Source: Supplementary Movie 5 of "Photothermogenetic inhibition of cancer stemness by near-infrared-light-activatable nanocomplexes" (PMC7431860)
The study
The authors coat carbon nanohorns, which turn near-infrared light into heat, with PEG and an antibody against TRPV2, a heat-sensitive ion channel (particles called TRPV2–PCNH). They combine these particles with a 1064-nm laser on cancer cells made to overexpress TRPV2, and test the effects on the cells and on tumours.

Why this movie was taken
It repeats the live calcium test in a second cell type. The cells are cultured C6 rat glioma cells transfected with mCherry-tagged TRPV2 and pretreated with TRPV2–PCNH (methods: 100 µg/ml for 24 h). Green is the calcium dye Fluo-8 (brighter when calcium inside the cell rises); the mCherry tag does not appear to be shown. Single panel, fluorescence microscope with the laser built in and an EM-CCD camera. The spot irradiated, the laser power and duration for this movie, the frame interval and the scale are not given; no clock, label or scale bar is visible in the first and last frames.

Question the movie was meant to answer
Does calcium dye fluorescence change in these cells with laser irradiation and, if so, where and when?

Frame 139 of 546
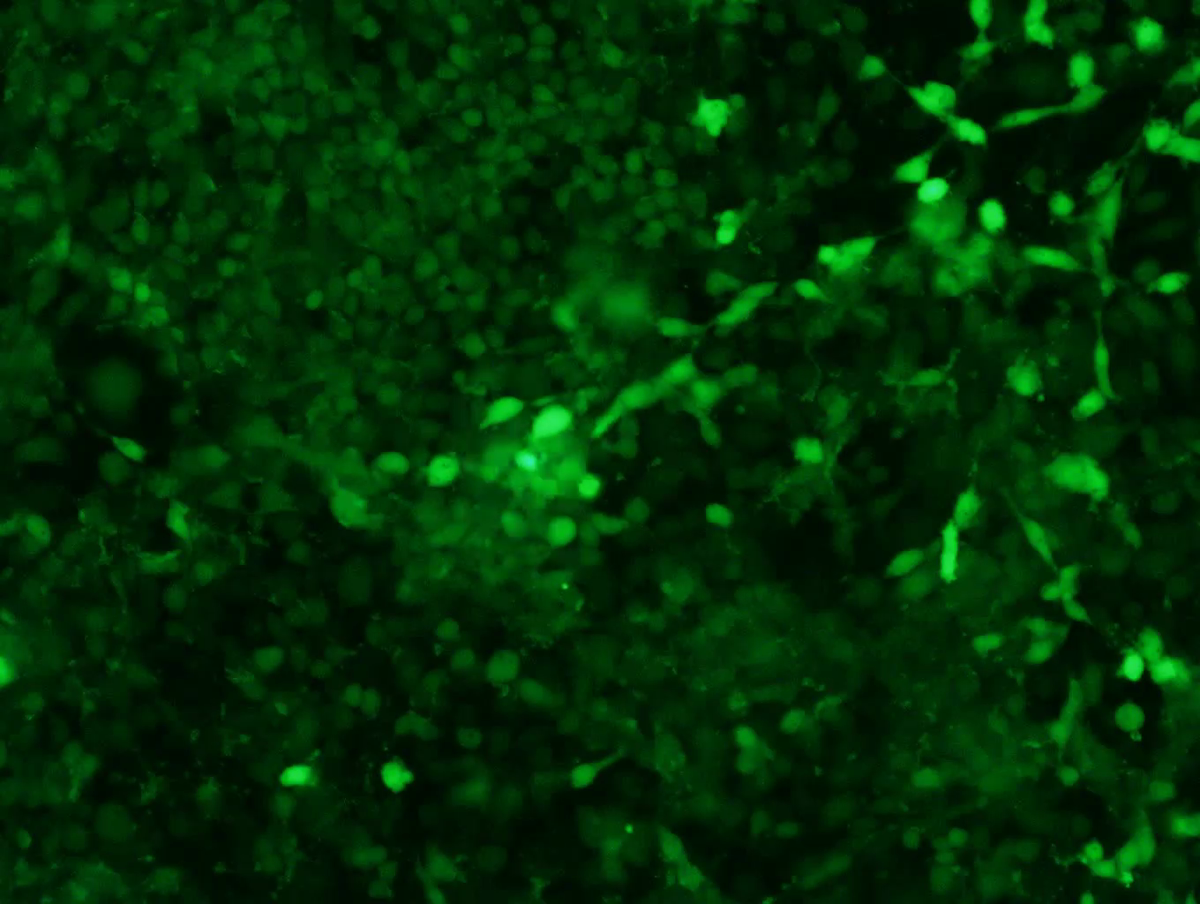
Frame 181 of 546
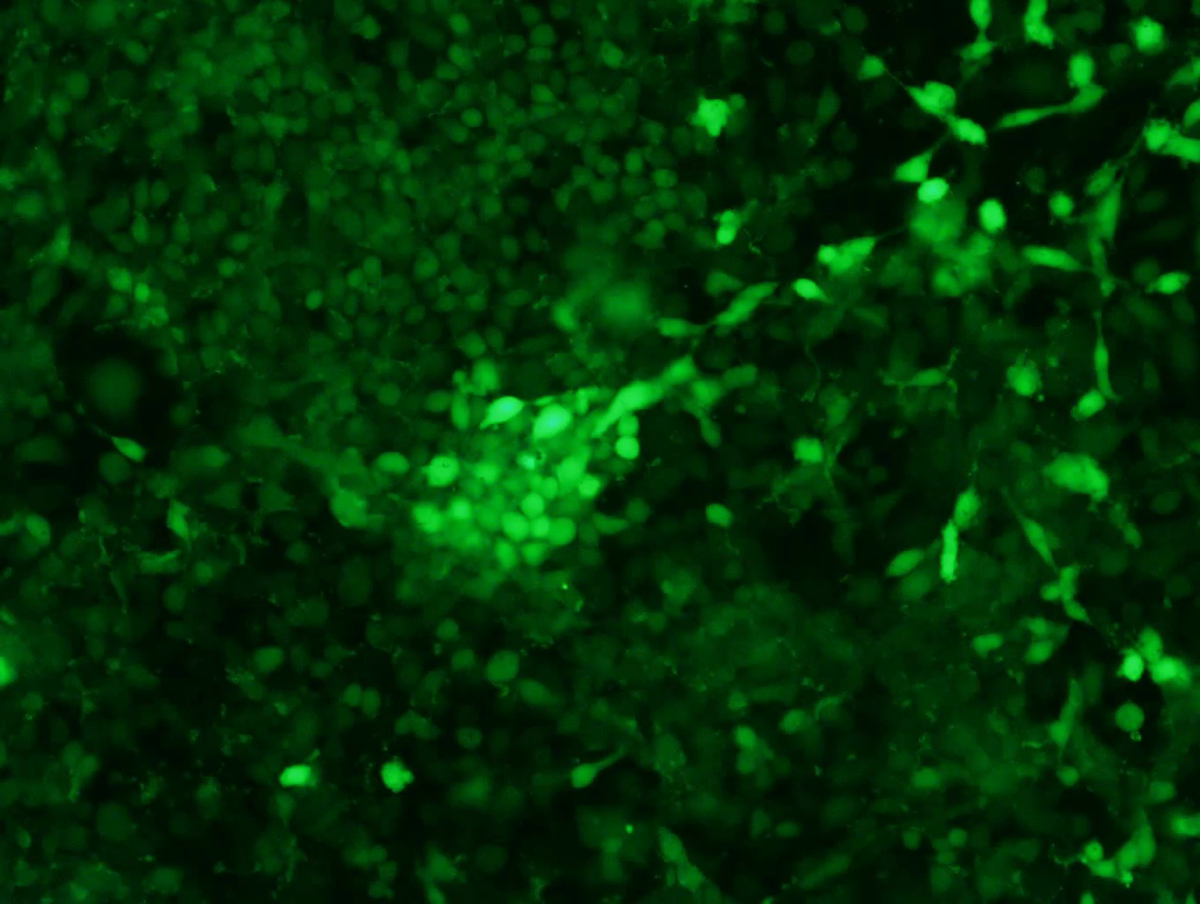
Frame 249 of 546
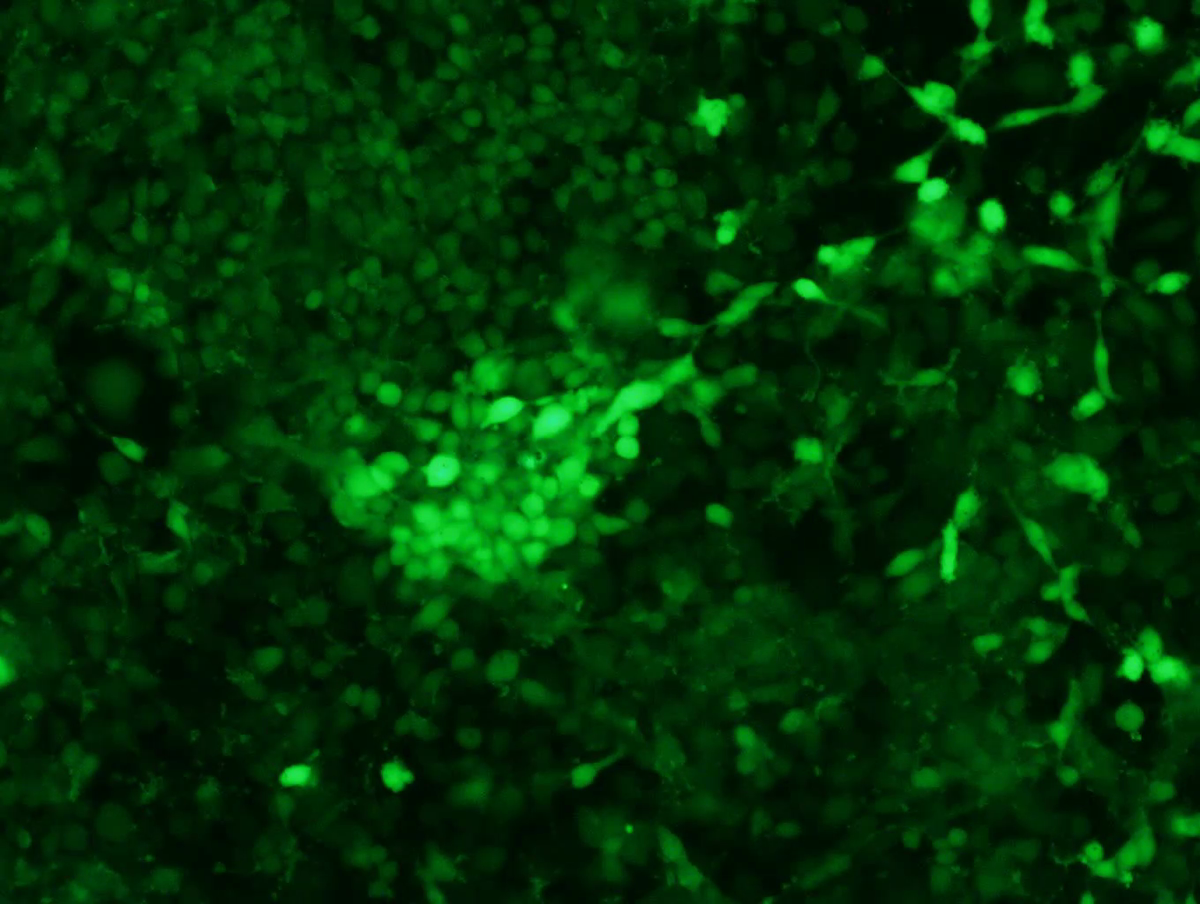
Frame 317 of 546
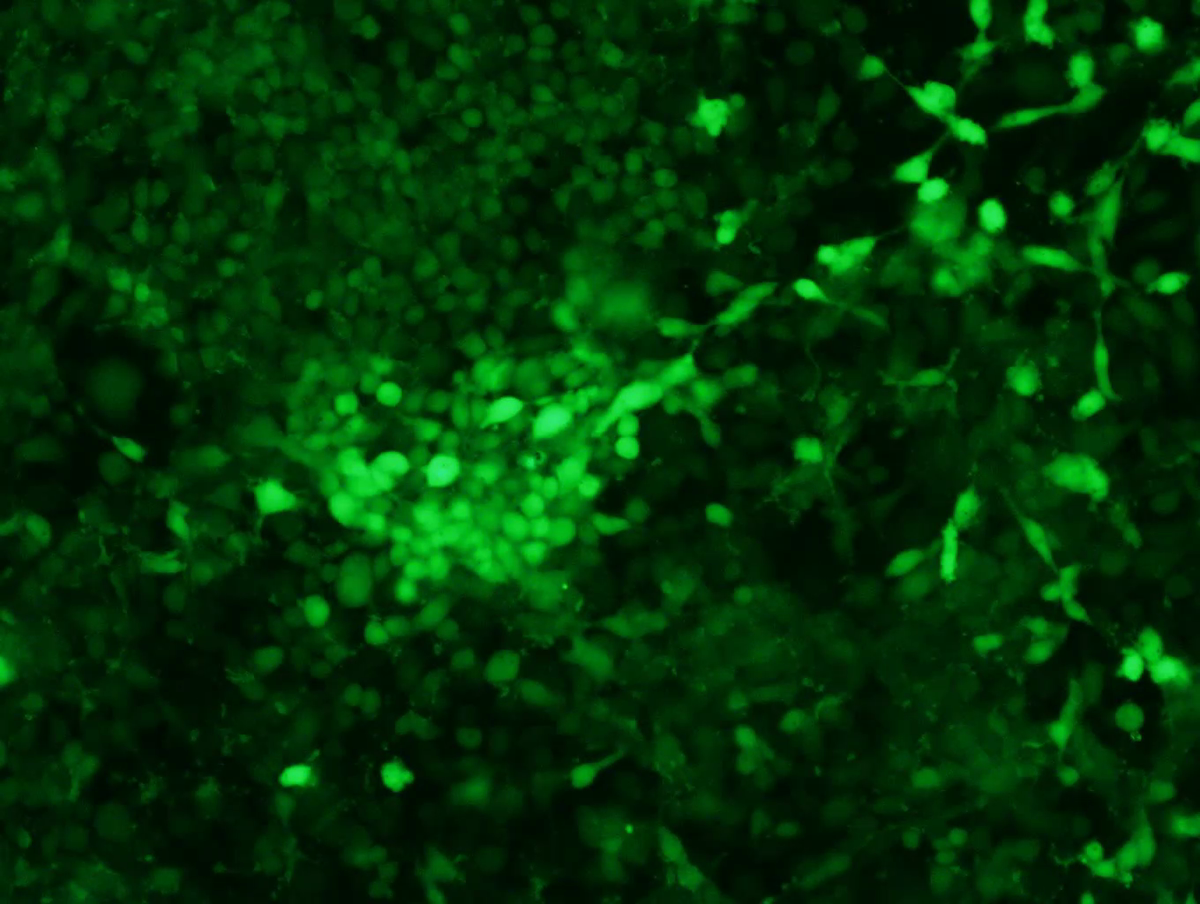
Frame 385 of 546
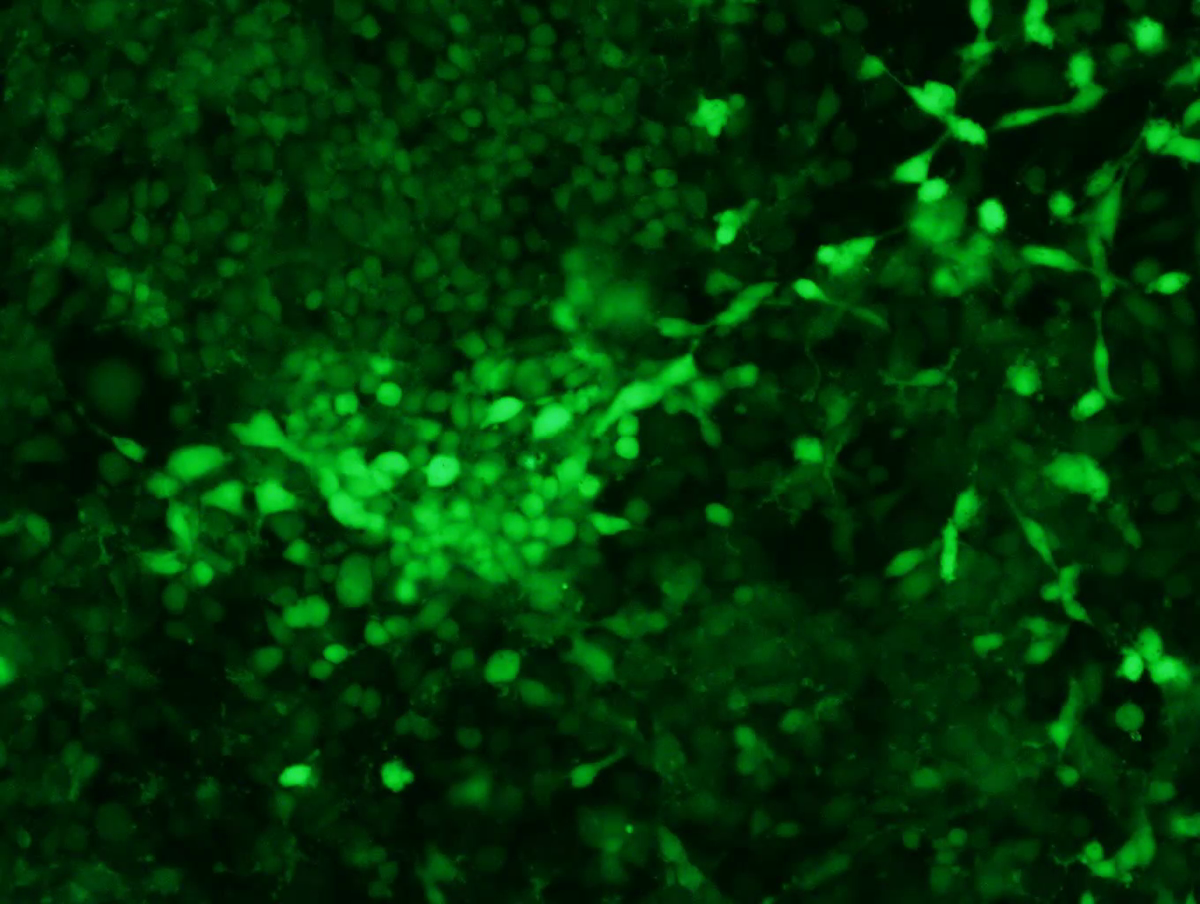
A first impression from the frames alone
Most of the calcium response is recruited after the probable end of heating. Seen: only a tight group is bright at frame 139, yet a broad patch is bright by 249 and new cells still switch on at about 328-351, 395-430 and 487-517. The dimming that probably marks heating lifts between about 139 and 154. Inference: direct heat opening of TRPV2 can explain the first cells but not the later ones, so a second process probably carries the response. It could be ATP or another diffusing signal from injured or loaded cells, or slow calcium loading after earlier heating. If so, the treatment would affect many more cells than it heats. The laser timing is inferred, not marked.

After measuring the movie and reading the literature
Calcium spreads to neighbours after the heating laser stops
In one movie, 65 of 74 strongly responding glioma cells began their calcium rise after a roughly one-second heating pulse had apparently ended, a spread to neighbours that the authors already report and attribute, without a test, to gap junctions.

The decisive tests of mechanism cannot be run: there is no laser record and no blocker experiment for this movie. What can be checked is timing and place, and there the observation holds. It is also already in the paper.

The dye supplies an approximate laser record. Cells that never respond dim from frame 111, most strongly around a point within 15 pixels of the first calcium rise, and recover after frame 138. That is about 28 frames, like the control movies, for a stated one-second pulse. The near-to-far difference is gone by about frame 146, and nothing like it recurs later. Reading the dip as heat dimming is an inference.

Of 74 strongly responding cells, 9 had begun to rise by frame 138, 18 by 146, and 37 began only after 250. Area gives the same picture: 4% active at frame 138, 37% at 249, 78% at 385. Late cells stay flat and then rise, in outward order, at roughly 16 micrometres per second on an inferred scale and frame rate.

The spread is one-sided. Beyond 170 pixels, 34 of 90 cells to the left responded, but 0 of 81 above and 0 of 56 to the right, although they dimmed equally. So heat alone does not set who responds. Particle load and channel level per cell are unseen and might.

The best account is an intercellular calcium wave, with a speed in the range known for astrocytes. The first reader's second process is therefore supported, but not ATP in particular. Cells that seemed to fire across a gap do not firmly favour a released messenger: 5 of 45 are over 60 pixels from an active pixel at a high threshold, 0 of 45 at a low one. A free messenger should also have reached the silent sides, unless those cells cannot respond. Delayed loading in each heated cell is less likely, not excluded.

The authors write that calcium 'propagated from directly irradiated cells to adjacent cells over time, even after switching off the laser', cite this movie, and suggest gap junctions; Supplementary Figure 3b shows it. A related study of heated particles in MCF-7 cells separated ATP-borne from gap-junction waves.

Repetition is untestable: the five other movies show a few U2OS cells each, and in Movie 4 the single neighbour barely changed. This check adds counts and a direction bias for one field. Apyrase and carbenoxolone, used separately, would settle the carrier.

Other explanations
1. ATP or another released messenger as sole or main carrier within the wave: about 35%. For: with a high activity threshold 5 of 45 late cells lie over 60 px (32 um) from an active pixel. Against: with a low threshold it is 0 of 45, and 4 of 45 over 40 px, so the apparent gaps depend on threshold; strong one-sidedness.
2. Gap junctions alone (authors' view): about 35%. For: median gap 16 px, under a cell width or so; one-sided spread fits patchy coupling. Against: untested.
3. Slow or delayed calcium loading within each heated cell: about 13%. For: sustained plateau; unseen particle load and TRPV2 level could explain the left bias. Against: flat for up to about 300 frames, then a rise; outward order; equal dimming elsewhere with no response.
4. Continued laser, second pulse or travelling heat front: under 4%. Against: gradient gone by frame 146 and no later focus-centred dimming.
5. Spontaneous activity, drift, bleaching or display scaling: under 2%.
6. Medium flow carrying a messenger left: possible reason for the asymmetry, about 15%; not tested.

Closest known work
PMC7431860 (source; passages and figures opened): same movie, same claim; only the counts and the one-sidedness are added here, and the carrier is left open.
PMC11469046 (nearest other paper, passages opened): near-infrared heating of particles in single MCF-7 or HeLa cells starts calcium rises in unheated neighbours, attributed to ATP at higher power and gap junctions at lower power, the latter blocked by carbenoxolone or octanol. Same phenomenon; differs in cells, particle and lack of added TRPV2, and it tests the carriers.
PMC5640625 (passages opened): astrocyte waves, proximal by gap junctions 22.6 um/s, distal by ATP 9.3 um/s; mechanical trigger.
PMC5553643 (passages opened): wave between separated microglia, 10.4 um/s; its title assigns ATP/ADP.
PMC2807438 and PMC5768725 (search abstracts only): C6 calcium response to ATP; particle-antibody switch for TRPV1.
Nothing conceptual is left as new.

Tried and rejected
Temperature front, second pulse, drift, saturation, keyframe jumps and pre-laser spontaneous activity: rejected by measurement. Distance gaps as evidence for ATP: withdrawn as firm evidence, since they vanish at a lower threshold. Linear versus square-root fits did not separate relay from diffusion. The printed cross lies, by rough registration, some 75 px from the measured dip centre; I treated it as approximate. Upper-right cells were dropped because they brighten before the laser. Movie 6 fluorescence falls and recovers repeatedly and Supp. Fig. 4 labels these lows OFF and highs ON; whether the lows are heat dimming was not pursued.

